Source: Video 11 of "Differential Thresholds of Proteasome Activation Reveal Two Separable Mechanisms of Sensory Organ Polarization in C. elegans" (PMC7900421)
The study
The authors film late embryos by spinning disk confocal microscopy to ask how the mouth and the sensory organs of the head, including the paired amphid (AM) organs, take shape.

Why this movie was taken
To follow cytoskeletal and polarity markers at the front of the head. Three embryos labelled N2 (wild type; no treatment) are stacked vertically, all seen head-on, from about lima bean to 1.5-fold stage. Top: tubulin green, cell membranes magenta. Middle: MLC-4 (non-muscle myosin regulatory light chain) green, pmir-124 reporter magenta (many AM neurons and a few other ciliated neurons). Bottom: PAR-6 (apical polarity protein) green, NMY-2 (non-muscle myosin II heavy chain) magenta. White lines and arrowheads were added by the authors; in the middle and bottom panels the lines mark the position of the prospective mouth. The arrowheads probably mark AM structures, but the available caption is cut off. Clocks read h:min and differ: 00:00 to 00:52 top and bottom (about 4 min per frame), 00:00 to 00:26 middle (about 2 min). A scale bar is drawn at bottom right; its length is not given in the available text.

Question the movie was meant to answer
Where is each marker in the head over this period, and does its distribution change?

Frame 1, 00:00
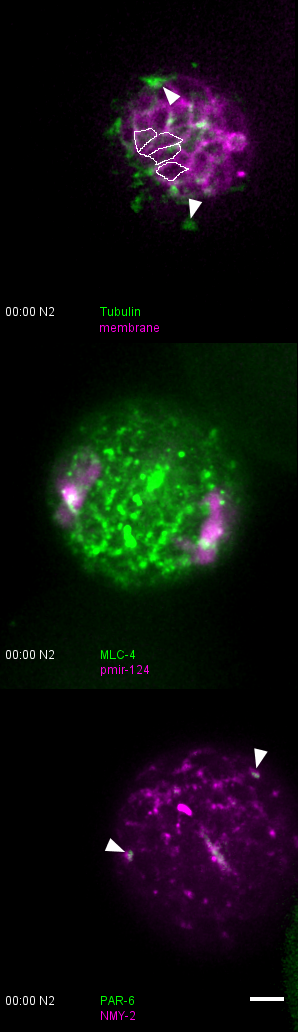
The front of the embryonic head is a packed ball of neuronal, glial, epidermal and pharyngeal precursors that must open a mouth at its centre and place sense organs around it. From other work, each amphid bundles the ciliated dendrite tips of 12 neurons with a sheath and a socket glial cell; PAR-6 marks the gathered tips, which attach to the migrating epidermis and are carried anteriorly while the cell bodies lag [PMC6400498]. Non-muscle myosin (NMY-2 heavy chain, MLC-4 light chain) can constrict or tense cell surfaces, PAR-6 marks apical domains, and tubulin reports microtubules. The movie asks where these components gather as the organs and mouth take shape.

At the start, the two amphid groups are still far apart: pmir-124-expressing neurons form a cluster on each flank. Each cluster has a spot where MLC-4 overlaps the reporter, perhaps the gathered tips, although many MLC-4 foci elsewhere are as bright. PAR-6 and NMY-2 coincide in two small peripheral spots, and tubulin is enriched at two marked sites at the head margin, consistent with paired amphids in all three embryos. PAR-6 and NMY-2 also share a central streak at right angles to the line between the amphids, as the left-right midline should run. It is probably the apical midline of the pharynx, where PAR-6 collects in other work [PMC3764189], rather than the mouth site. NMY-2 strands are already denser between the amphids on one side of the head, but MLC-4 is scattered, so contractility is not yet obviously focused.

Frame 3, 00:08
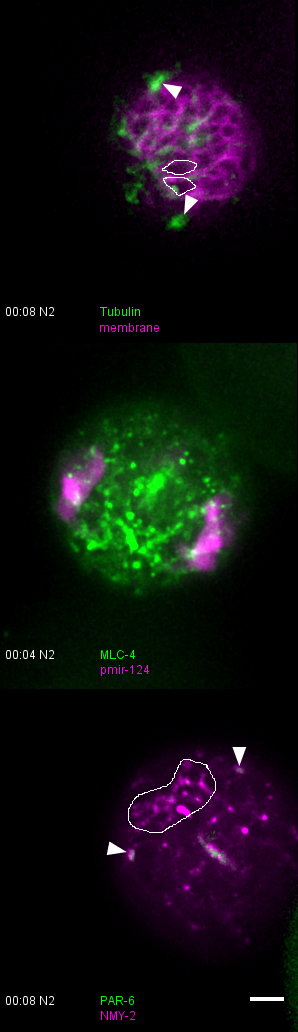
The amphids begin to move toward one another around one side of the head, and myosin becomes denser in the tissue between them. The gap between the PAR-6/NMY-2 spots narrows by about 8%, almost entirely because one spot shifts. The central streak keeps its place but swings by roughly 10–15°, so part of the sweep is the head turning; turning alone would not close the gap. In the MLC-4 embryo, after only 4 min, the pmir-124 clusters have swung around the head by about 5° without coming closer, which fits turning more than convergence. One marked tubulin site creeps along the margin.

NMY-2 between the amphids has changed from short strands to discrete foci, now outlined as the prospective mouth, and rises from about 1.6 to 1.8 times its level in the rest of the head. Pulsed or apical contraction there might draw the amphids along, though migrating epidermis could equally carry them. The outline excludes the PAR-6 streak, in keeping with a pharyngeal identity. Two cells are outlined in the tubulin embryo instead of four, which may reflect only tracing or focus.

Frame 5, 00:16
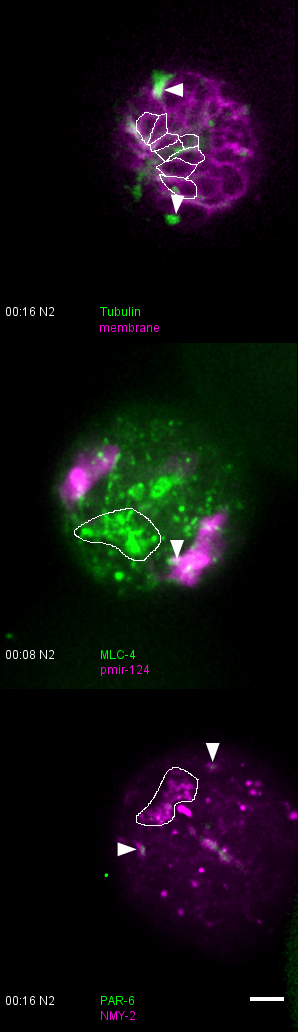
The tissue between the amphids is tightening while the amphids close in, which fits contraction at the prospective mouth. In the NMY-2 embryo, the outlined field of foci shrinks at each step to roughly half its area, while NMY-2 inside it rises from about 2 to 2.5 times the level in the rest of the head, so the foci are compacting and not merely being redrawn. Apical constriction or cells sinking inward could do this. The first faint PAR-6 flecks appear within the field, suggesting that apical surfaces begin to gather where myosin already is. The flanking PAR-6 spots both move inward, one faster than the other, narrowing their gap by about a fifth while the central streak stays put.

MLC-4 foci also form a more compact field. On one flank a stubby process now protrudes from the pmir-124 cluster toward that field while the cell bodies lag, suggesting the dendrite tips move first.

In the tubulin embryo, a contiguous arc of seven wedge-like cells is traced between the amphid sites, perhaps a partial rosette, and one tubulin site begins to lengthen inward.

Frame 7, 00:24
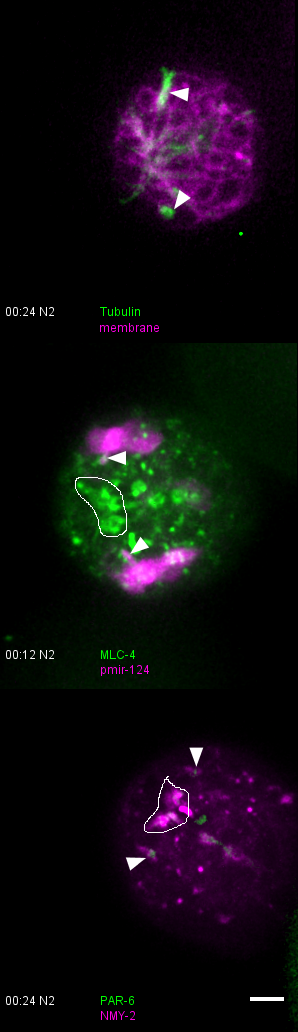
Both amphids now send their tips ahead of the cell bodies toward the mouth site, where PAR-6 joins the compacting myosin. In the MLC-4 embryo, a narrow process reaches out of each pmir-124 cluster toward the MLC-4-rich field: one lengthens and its partner has just appeared. This supports tips leading, whether pulled or extending themselves. The clusters' swing of about 40° is mostly the whole embryo turning, since the mouth field and central MLC-4 patches turn with them. A bright MLC-4 rod neither moves nor turns, so it probably lies outside the embryo, perhaps on the eggshell.

In the third embryo, scattered NMY-2 foci merge into a few brighter clumps, consistent with actomyosin contraction, and PAR-6 inside the field rises about fourfold. These patches are probably apical ends of mouth-forming cells or of other sense organs collecting there. The flanking PAR-6 spots come about a sixth closer, and the pharyngeal streak begins to break into patches. A separate PAR-6 patch strengthens between that streak and the mouth site.

One tubulin site has become a slender, inward-pointing rod, probably microtubules aligned along a dendrite bundle, and fainter microtubule spokes now radiate from a point between the amphids.

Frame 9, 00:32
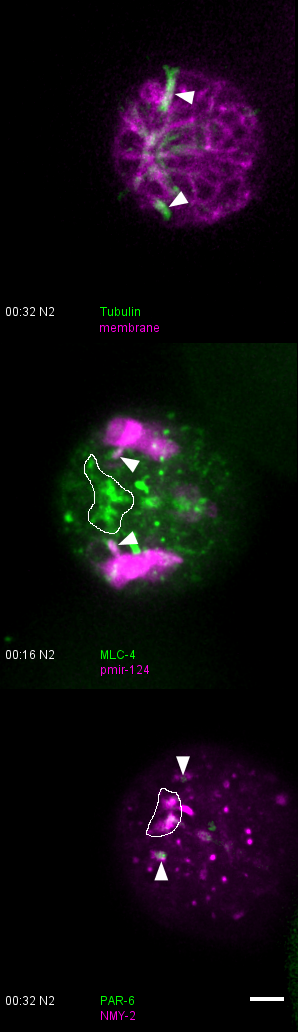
The amphids keep closing on the mouth site, now drawing level on either side of it, and the apical and contractile material between them is joining up. The MLC-4 patches coalesce into a continuous branched mass whose traced field lengthens rather than shrinks, so compaction pauses in this embryo while one arm reaches toward an amphid. An actomyosin network may be connecting across several cells, although stacked apical surfaces could look similar. The pmir-124 processes stay ahead of their cell bodies, and the gap between tips narrows by somewhat under a tenth.

The PAR-6 spots come about an eighth closer and swing into line across the NMY-2 clumps. The central streak turns a few degrees the same way, so head turning accounts for part of that alignment but not for the closing. PAR-6 inside the mouth field brightens by about half while the pharyngeal streak fades to patches aimed at it.

The second tubulin site extends into a short inward rod like its partner, suggesting both dendrite bundles now align toward the point where membranes and microtubules converge, in a clearer rosette-like array.

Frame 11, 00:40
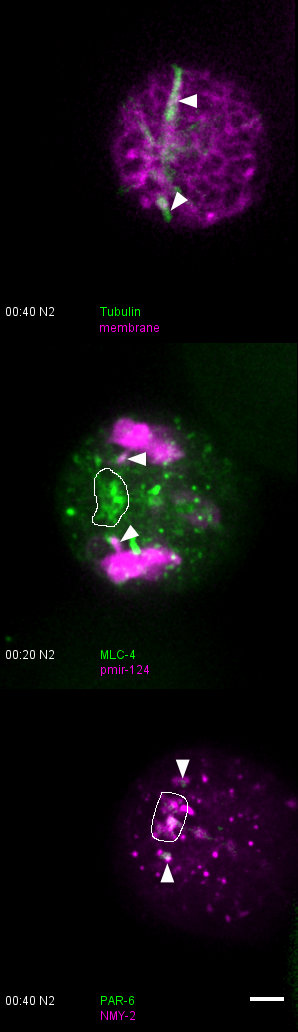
The amphids continue inward, more slowly in the PAR-6 embryo, and their dendrite bundles come into line with the mouth site. In the tubulin embryo, one microtubule rod lengthens by about a quarter toward the membrane convergence while its outer end stays at the head margin, so the bundle is probably extending or being stretched; its shorter partner lengthens slightly too. The convergence itself shifts until it lies between the two rods. The wedge-like membrane array gives way partly to compact cells, but microtubule spokes still meet at the centre, so a change of focal plane is more likely than loss of the rosette.

The MLC-4 field loses its arm toward one amphid and shortens by about a quarter, which gives no sign of a lasting tension link to that amphid. Its signal falls in step with the rest of the embryo, pointing to bleaching rather than loss of myosin from the mouth site. The gap between pmir-124 tips narrows by about a tenth, faster than the cell bodies approach; one tip carries an MLC-4 cap, perhaps marking its apical end. The PAR-6 spots come about 6% closer, yet the NMY-2 field between them widens slightly. PAR-6 stays concentrated within it.

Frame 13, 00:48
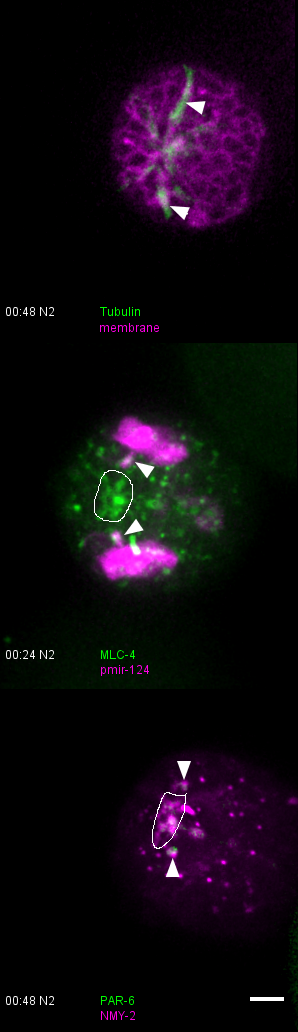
The amphid tips keep converging while the microtubule spokes around the mouth site sharpen. In the tubulin embryo, spokes continue to radiate from a point that now lies between the two dendrite bundles. These may be other sensory dendrites or elongated mouth-forming cells. The shorter bundle extends farther inward; its longer partner stops lengthening and tilts as its outer end slides along the margin, so the two sides advance at different times.

The PAR-6 spots come about an eighth closer, faster than before. The NMY-2 field between them narrows while lengthening slightly along the line joining them, consistent with directional contraction or cell intercalation, although the outline is hand-drawn. PAR-6 patches stay packed inside that field, and the nearest pharyngeal patch edges only slightly toward it.

The pmir-124 tips come roughly a tenth closer, more in the first step than the second. One process clearly lengthens while its cell bodies stay put, supporting tips leading. The MLC-4 field shortens slightly, and its brightness relative to the rest of the embryo does not change.

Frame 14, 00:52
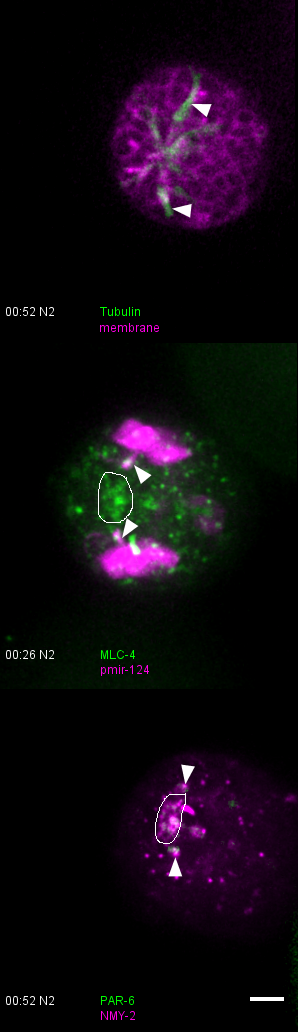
The amphid tips inch closer to the mouth site while microtubule-rich spokes keep meeting there. Both pmir-124 tips, with MLC-4 at their ends, advance while their cell bodies barely move, narrowing the gap by about 5%. The MLC-4 field hardly changes in length, and its brightest focus dims. Because its signal has faded in step with the whole embryo, this is more likely bleaching than loss of myosin; closing at least needs no visible rise there.

The NMY-2 field shortens by roughly a tenth along the line between the PAR-6 spots, which come only slightly closer. PAR-6 remains packed inside it, joined by a thin broken line toward the pharynx, as if the mouth site and gut tube share one apical axis. In the tubulin embryo, the five or six spokes stand out a little more sharply, probably other sensory dendrites, although mouth-forming cells remain possible. One amphid bundle tilts without extending.

Across the movie, myosin and then PAR-6 gather between converging amphid tips, which fits pulling but does not show it. No opening is visible. The bright MLC-4 rod beside one marked tip has held its place and angle throughout while the embryo turned about 80°, so it is probably outside the embryo and not part of the amphid.

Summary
The front of the wild-type head brings its paired amphids from opposite flanks to either side of a prospective mouth where myosin, then PAR-6, gathers. At 00:00, PAR-6 and NMY-2 share a small spot at each presumed amphid, and NMY-2 strands are already denser between them. By 00:16 (00:06 in the MLC-4 embryo), myosin foci form an off-centre field there. PAR-6 enters this field faintly at 00:16, rises steeply by 00:24–00:32 and stays. By 00:32 the PAR-6 spots lie in line across the NMY-2 clumps, and by 00:52 their separation has more than halved. The pmir-124 neurons send slender processes ahead of their cell bodies from about 00:08–00:12 on their own clock, and these draw closer until 00:26. Tubulin-rich amphid sites become inward-pointing rods, one by 00:20 and the other by about 00:28–00:32, and microtubule spokes converge at the mouth site from 00:24 onward. The embryos also turn during filming, by about 80° in the MLC-4 embryo, which explains much of the sweep around the head but not the closing gaps. Actomyosin contraction may pull the tips, but migrating epidermis could carry them: in other work, blocking epidermal fate stops amphid dendrite extension [PMC6400498]. No mouth opening is seen.

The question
The movie answers where the markers lie clearly, and how they change partly. Tubulin moves from peripheral patches (00:00) into aligned rods (00:32–00:52). PAR-6 marks two converging spots, probably amphid tips, and newly fills the mouth field with patches, while a central streak, probably the pharyngeal midline, breaks up and fades. NMY-2 changes from scattered strands to a compact field between those spots, rising from about 1.6 to 3.4 times the rest of the head by 00:24 and then holding. MLC-4 is concentrated there too (00:06–00:26), with additional signal at the pmir-124 tips; it dims, but in step with the whole embryo, so its enrichment is steady. Outlines are hand-drawn and focus may shift. There is one embryo per marker set and no perturbation, so cause is untested.

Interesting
First, PAR-6 accumulates in the mouth field only after NMY-2 foci have begun to compact there. Myosin may draw apical surfaces together before a polarized mouth epithelium forms, or apical ends of other sense organs may simply arrive later. Confidence is high for the rise and moderate for the order, because faint early PAR-6 may fall below the display threshold; depleting NMY-2 locally while following PAR-6 would test dependence.

Second, the two amphids advance at different times: one microtubule bundle lengthens until 00:40 and then tilts, while its partner forms later and lengthens until about 00:44–00:48. One PAR-6 spot also travels farther early on. Each side may have its own timing or resistance, although oblique viewing and head turning could mimic this. Confidence is moderate for the motion and low for its cause; tracking both tips in three dimensions across many embryos, then ablating one bundle, would test independence.

Third, five or six microtubule spokes share the mouth-centred array from 00:24 onward. Other sensory dendrites may use the same organizing centre as the amphids, but elongated mouth-forming cells are possible. Confidence is moderate; labelling inner labial, outer labial and cephalic neurons alongside arcade cells would identify them.

